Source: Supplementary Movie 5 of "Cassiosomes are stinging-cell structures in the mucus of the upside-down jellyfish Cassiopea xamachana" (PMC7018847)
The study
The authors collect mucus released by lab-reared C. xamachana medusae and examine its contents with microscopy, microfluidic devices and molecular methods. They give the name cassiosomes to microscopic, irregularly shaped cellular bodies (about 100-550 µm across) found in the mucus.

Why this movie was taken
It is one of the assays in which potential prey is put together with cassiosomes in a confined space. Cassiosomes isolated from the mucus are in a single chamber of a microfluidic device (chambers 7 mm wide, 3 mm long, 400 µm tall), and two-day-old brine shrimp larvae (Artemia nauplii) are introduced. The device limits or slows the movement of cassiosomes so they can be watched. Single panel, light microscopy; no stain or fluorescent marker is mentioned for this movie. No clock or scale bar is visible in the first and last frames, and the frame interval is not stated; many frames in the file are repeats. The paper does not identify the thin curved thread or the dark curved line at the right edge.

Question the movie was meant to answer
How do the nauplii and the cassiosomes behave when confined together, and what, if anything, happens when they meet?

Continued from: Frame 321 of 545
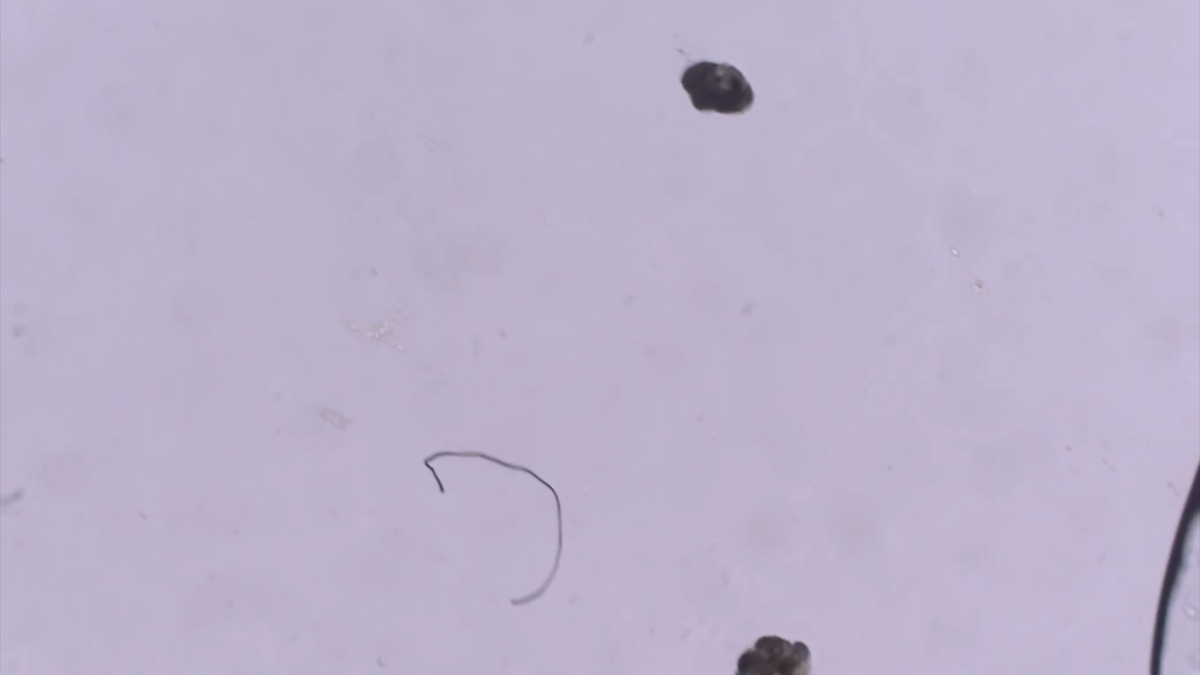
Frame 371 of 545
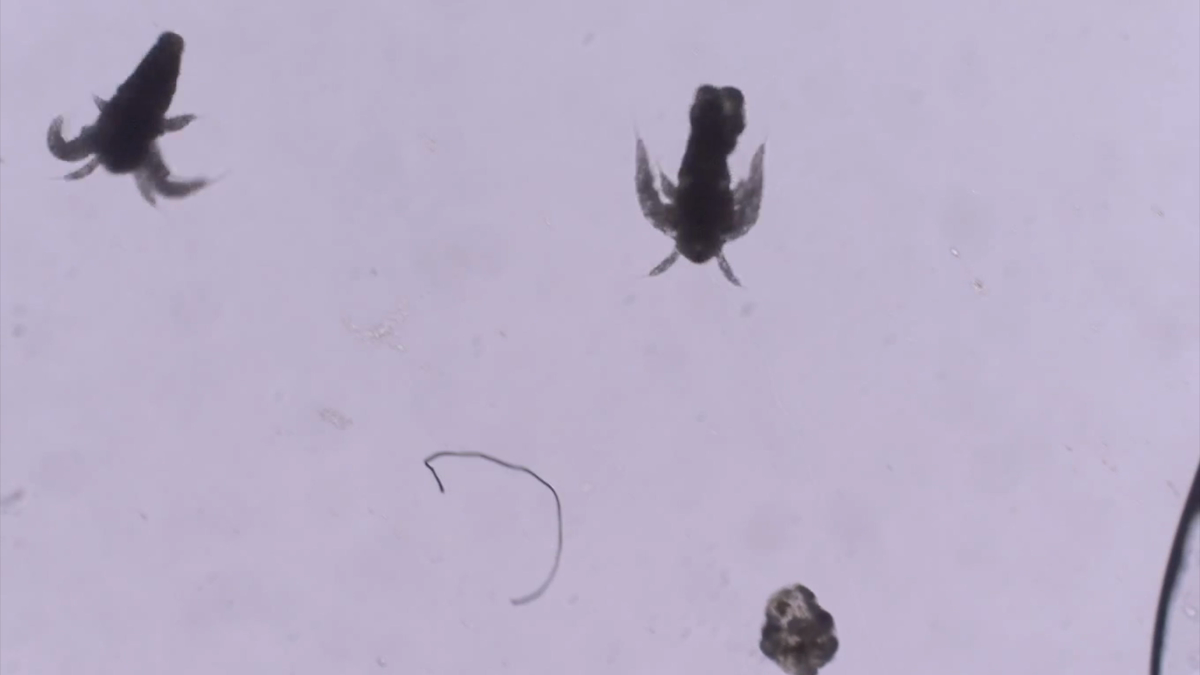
A nauplius has now met a cassiosome and the two stay joined. Two nauplii appear at the margin before the encounter, settling that more than one larva shares the chamber. One swims to the isolated cassiosome, still turning slowly; the tip of its first antenna touches it, and by the next distinct view a second antenna is curled around it. Both then pass out of view and return together, the cassiosome against the trunk through several large turns and finally travelling with its rear end. Wake-stirring alone would probably not keep them together, so adhesion is likely. Discharged nematocyst tubules could be the tether, but mucus, including the wisp it already carried, could also hold them and no strand is resolved. First contact and later attachment are on opposite flanks, so the larva may have rolled or the cassiosome shifted before sticking.

The larva is not paralysed by the touch: its antennae are spread in successive views, then both fold back in a stroke that carries the pair forward. Yet it has mostly pivoted near the encounter site, fitting lopsided drag, though free larvae also turned often. Any lasting venom effect on rowing has not yet appeared.

The second nauplius carries no cassiosome, offering a useful comparison. The untouched cassiosome keeps creeping and turning slowly.

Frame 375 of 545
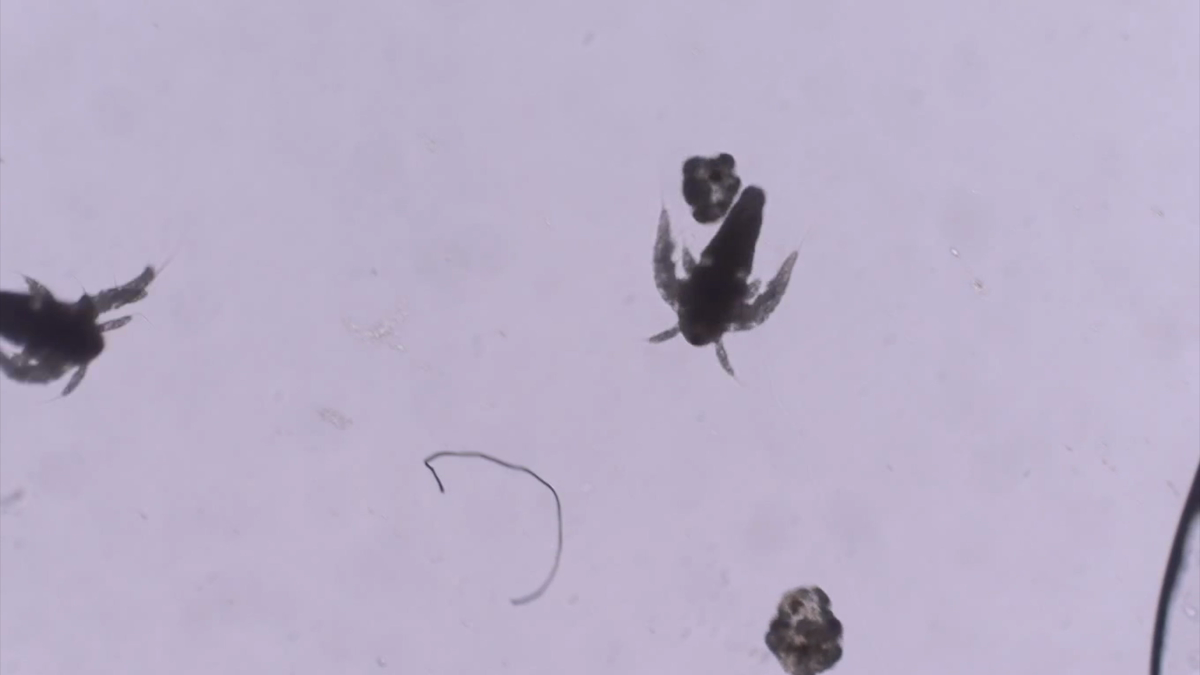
The joined nauplius has probably stopped or slowed its rowing, the first hint that contact may be affecting its limbs. Its second antennae stay folded back along the trunk in every view, while the body glides head first by about half its length and yaws some 20 degrees. The free nauplius, over the same interval, folds its antennae back, brings one out again and roughly reverses its heading. Venom acting on nerve or muscle could hold a larva at the end of its stroke, but so could an ordinary pause, and an unseen stroke may have supplied the advance.

The cassiosome is carried along by a similar distance as it slips from over or under the trunk tip to one flank. It now shows its whole lobed outline and meets the trunk, if at all, only along a narrow edge. A loose tether of tubules or mucus would allow that shift, but fresh detachment with drag in the wake is also possible. The untouched cassiosome only creeps.

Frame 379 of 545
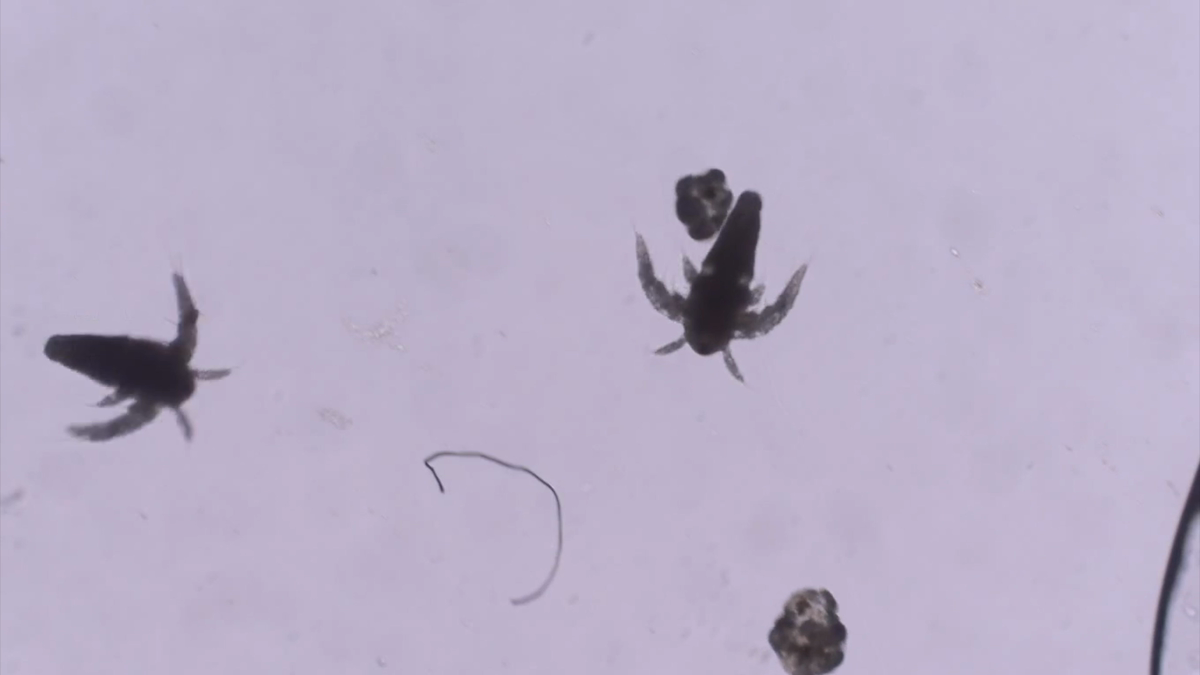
The nauplius beside the cassiosome can still move both second antennae, but it is barely travelling. The limbs open slightly away from the trunk, almost symmetrically, so they are not rigidly locked at the end of a stroke. That could be the start of a normal recovery stroke, or folded limbs going slack as muscle drive fades. Its body shifts by less than a tenth of its length, while the free nauplius advances more than half a body length as one antenna sweeps from ahead of the head out to the side and its partner stays folded back. The contrast fits impaired rowing, but a pause between strokes would look the same over so short an interval.

The cassiosome turns and moves up the flank toward the larva's head, keeping close to the trunk. Staying close makes the detachment I raised earlier somewhat less likely, though the tether, if any, remains unresolved and wake or ciliary creep could also carry it there. The untouched cassiosome only drifts slightly.

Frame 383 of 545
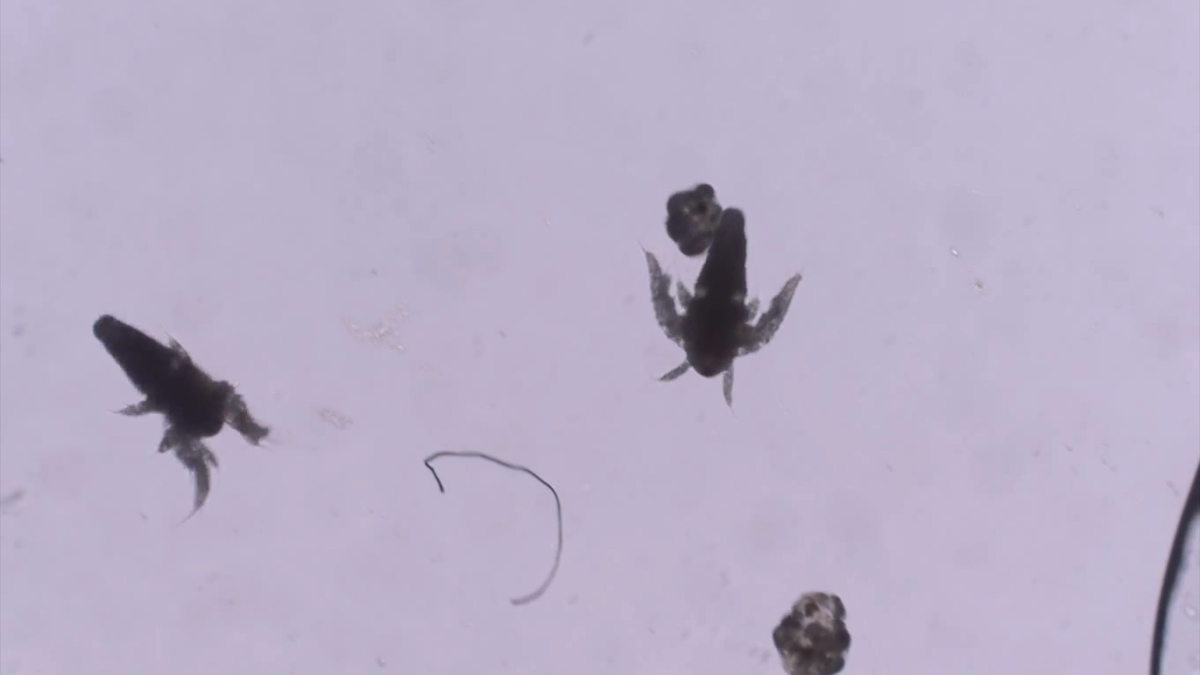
The joined nauplius fails to carry through the limb recovery it seemed to begin, which strengthens the case for impaired rowing. Instead of swinging forward, its second antennae stay angled back and close slightly toward the trunk, more clearly on the cassiosome's side. The body slides only about a tenth of its length head first and turns a few degrees. The free nauplius meanwhile brings both second antennae ahead of its head and turns roughly 25 degrees, apparently finishing a recovery stroke. Small limb movements without a full beat would fit venom weakening nerve or muscle, but drag from the load or a short pause could look similar.

The cassiosome travels with the larva, keeping nearly the same place beside the trunk tip and now meeting or overlapping its edge. That shared movement favours a tether over fresh detachment, although neither tubules nor mucus can be seen. The untouched cassiosome drifts only slightly, so bulk flow across the chamber is unlikely to account for the pair's movement.

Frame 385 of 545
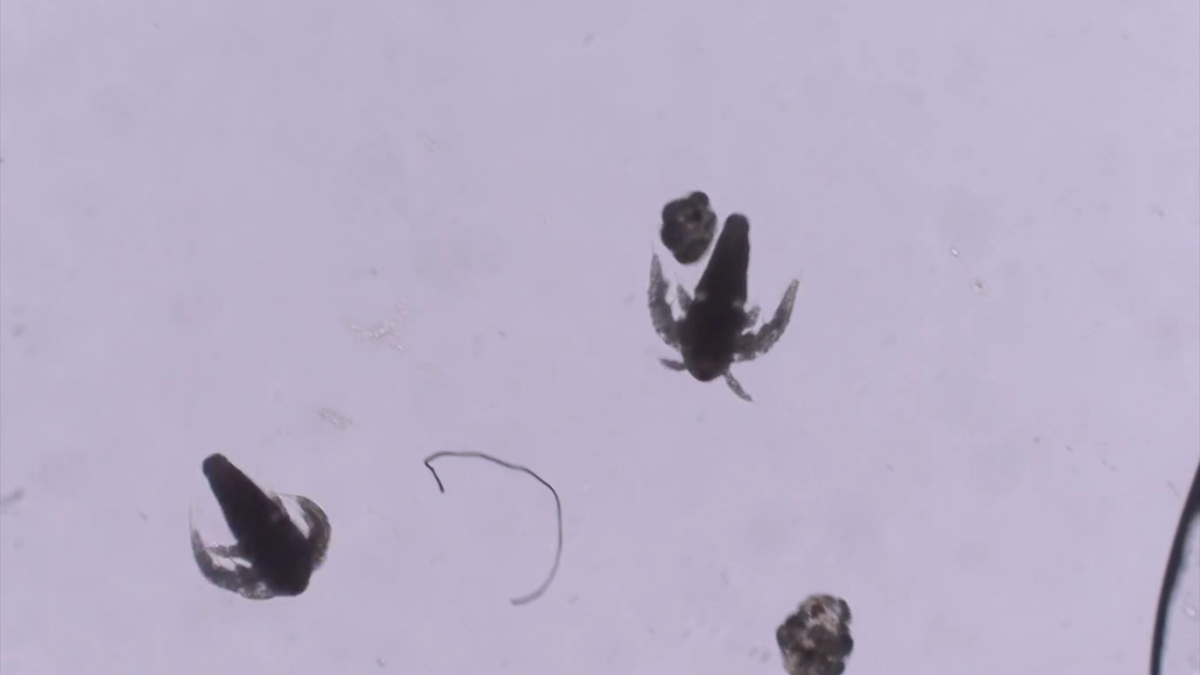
The paired larva still moves its limbs but makes no propulsive stroke, while the free nauplius delivers a full one. The free animal sweeps both second antennae from ahead of its head back around its trunk, advancing a little over one body length and turning only 10 to 15 degrees. Over the same interval its neighbour's second antennae close slightly further against the trunk, and its short first antennae swing outward from the head. Some nerve and muscle control therefore probably persists, although slack limbs could also drift. The body barely shifts, which fits venom weakening the main swimming muscles more than complete paralysis, but a pause is still possible.

The cassiosome slides slightly headward and now lies across a narrow strip of clear fluid from the trunk. That weakens my case for a tight attachment: only a slack, unresolved strand of tubule or mucus could still join them, and release is again plausible. If it has let go, load drag no longer explains the missing strokes. The untouched cassiosome hardly moves.

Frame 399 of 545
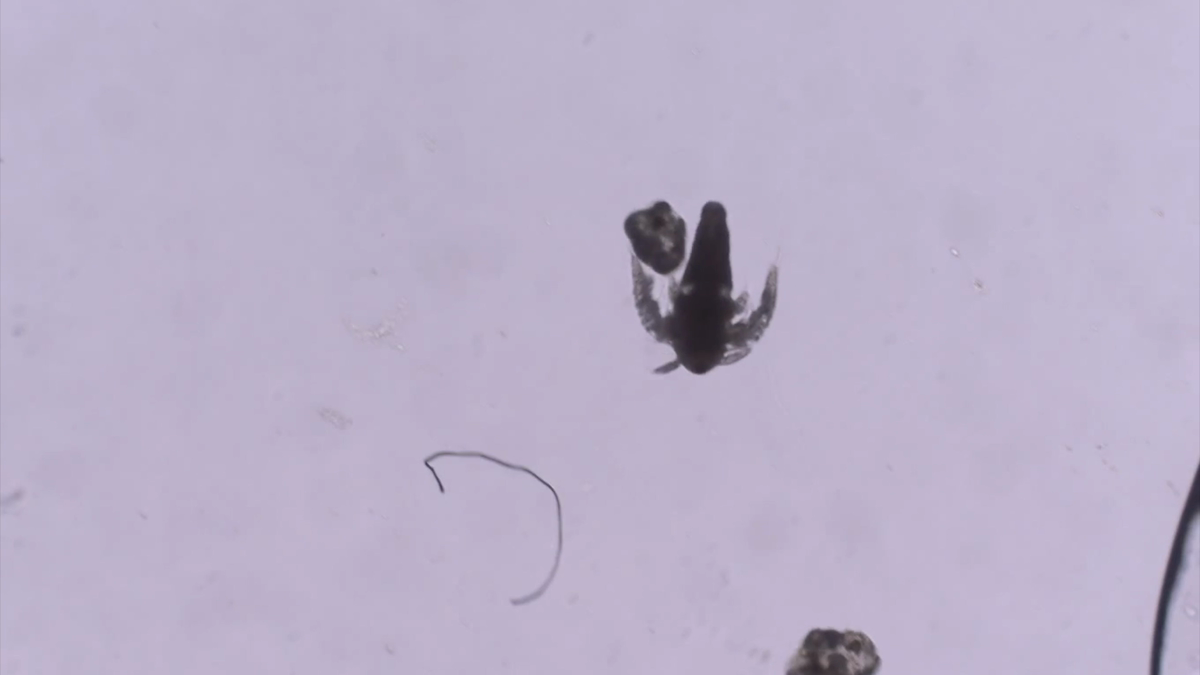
The paired nauplius makes no visible rowing stroke through this whole interval, so a brief pause is becoming a weaker explanation and impaired swimming muscle a stronger one. Its second antennae stay folded back with only slight shifts, while the free larva turns about 60 degrees and swims out of view head first. The paired larva instead slips sideways and slightly tail first by less than a quarter of its length, a direction its power stroke would not produce.

It is not fully paralysed: the first antenna on the side away from the cassiosome swings from ahead of the head to the side and then back. Venom may be disabling the swimming limbs first, although capsules firing and venom entry remain unseen.

The cassiosome turns and shifts with the larva, keeping a narrow gap from the trunk and now meeting or overlapping the tip of a second antenna. That revives the idea of a slack or limb-level tether over release. The untouched cassiosome creeps the opposite way, arguing against a chamber-wide current.

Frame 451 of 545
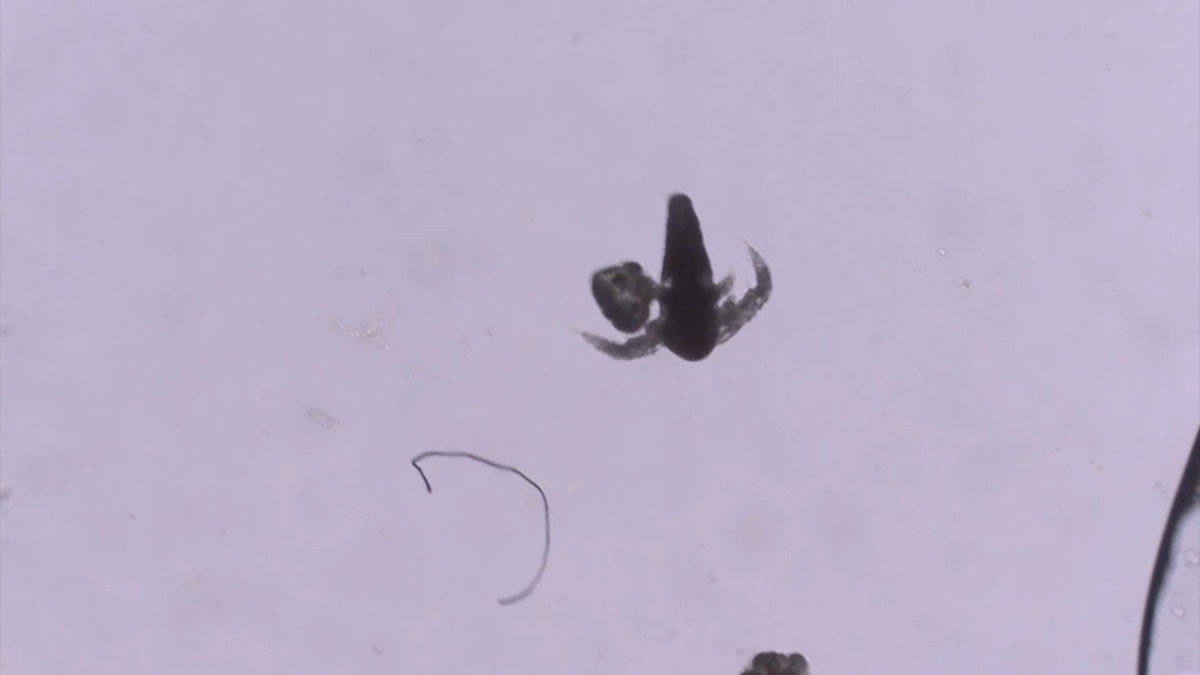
The paired nauplius moves both swimming limbs again, so I was too quick to suggest that venom was disabling them. What remains is weak, uncoordinated rowing. After barely changing at first, the second antenna on the free side swings outward as the body pivots about 25 to 30 degrees. The one beside the cassiosome opens later. The free-side limb then folds partly back while its partner stays out, and the body turns most of the way back with almost no net travel. Neither limb is seen reaching ahead of the head, as in a normal recovery, though intermediate positions could be missed.

The cassiosome slides about its own width headward, ending against or very near the trunk and in the space the near antenna needs to fold back. Blockage could therefore explain the lopsided strokes as well as venom could. Its continued closeness through the pivot favours a flexible tether, still unresolved. No free larva is in view for comparison, and the untouched cassiosome creeps mostly out of sight.

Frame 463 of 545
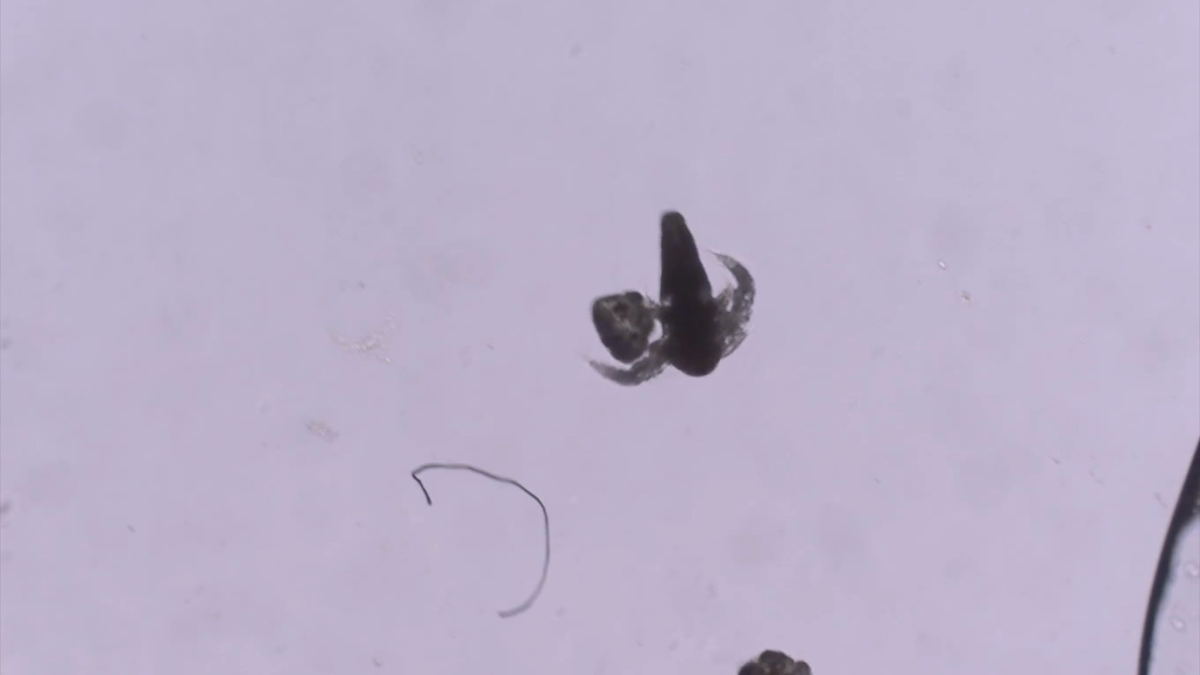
The paired nauplius still has some movement in one swimming limb, but that limb no longer rows effectively. The second antenna on the free side folds gradually closer to the trunk, while its partner stays out to the side. Net travel is minimal, and the body turns only about five degrees toward the free side. A one-sided power sweep should turn it the other way, so this fold is probably a weak contraction or passive slackening. Venom acting on nerve or muscle would fit, although no sting is visible and the cassiosome still blocks the near limb.

The cassiosome turns with the larva and edges slightly headward, closing on the base of that limb. This shared movement supports a flexible tether; ciliary pushing by the cassiosome could even be driving the small turn. The untouched cassiosome creeps a little further inward, once a shift of the whole view is allowed for, so it remains active without prey contact.

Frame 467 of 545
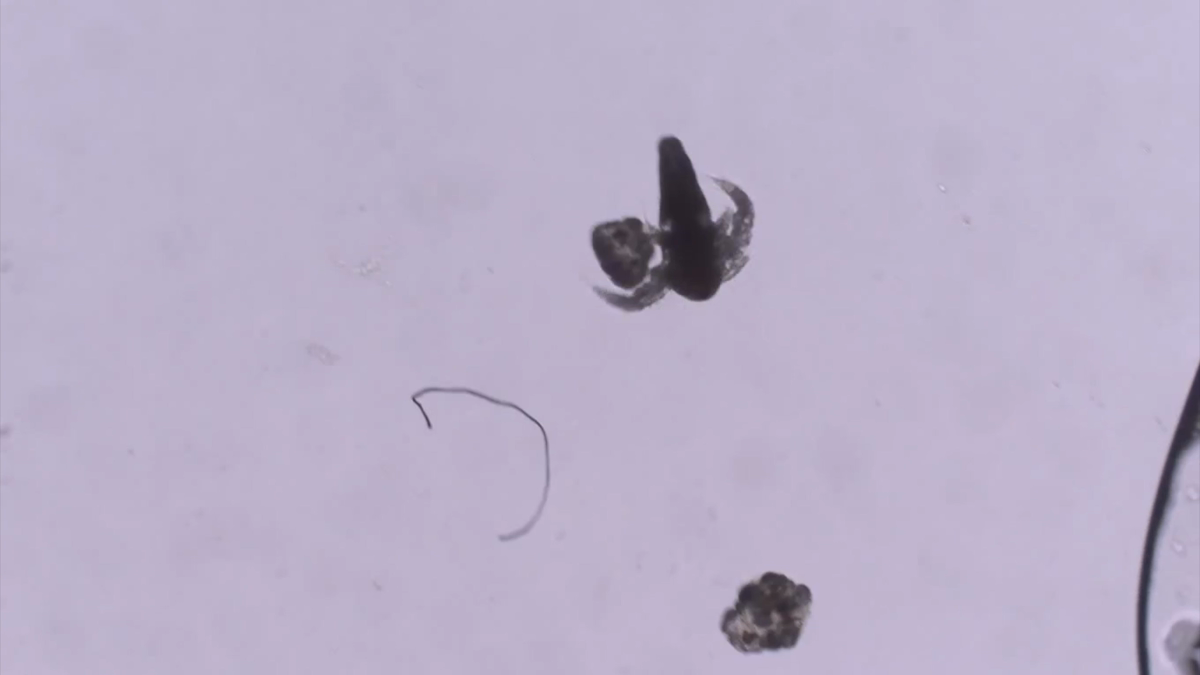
The paired nauplius is now almost motionless. Once a shift of the whole view is allowed for, its body stays put and turns by no more than a degree or two. The second antenna on the free side stays folded, and the tip of its partner moves in only slightly, so neither delivers a stroke. This extends the loss of effective rowing and fits venom acting on nerve or muscle, but the interval is too short to exclude a pause.

The cassiosome keeps its place beside the larva. A short bridge with fine bristles spans the gap just behind the base of the near antenna, and is probably the larva's own mandible, its third pair of limbs. Contact through that limb could hold the two together without a long tether, although no discharged tubule or mucus strand can be identified.

The untouched cassiosome comes fully into view because the view moved; its own creep is very small.

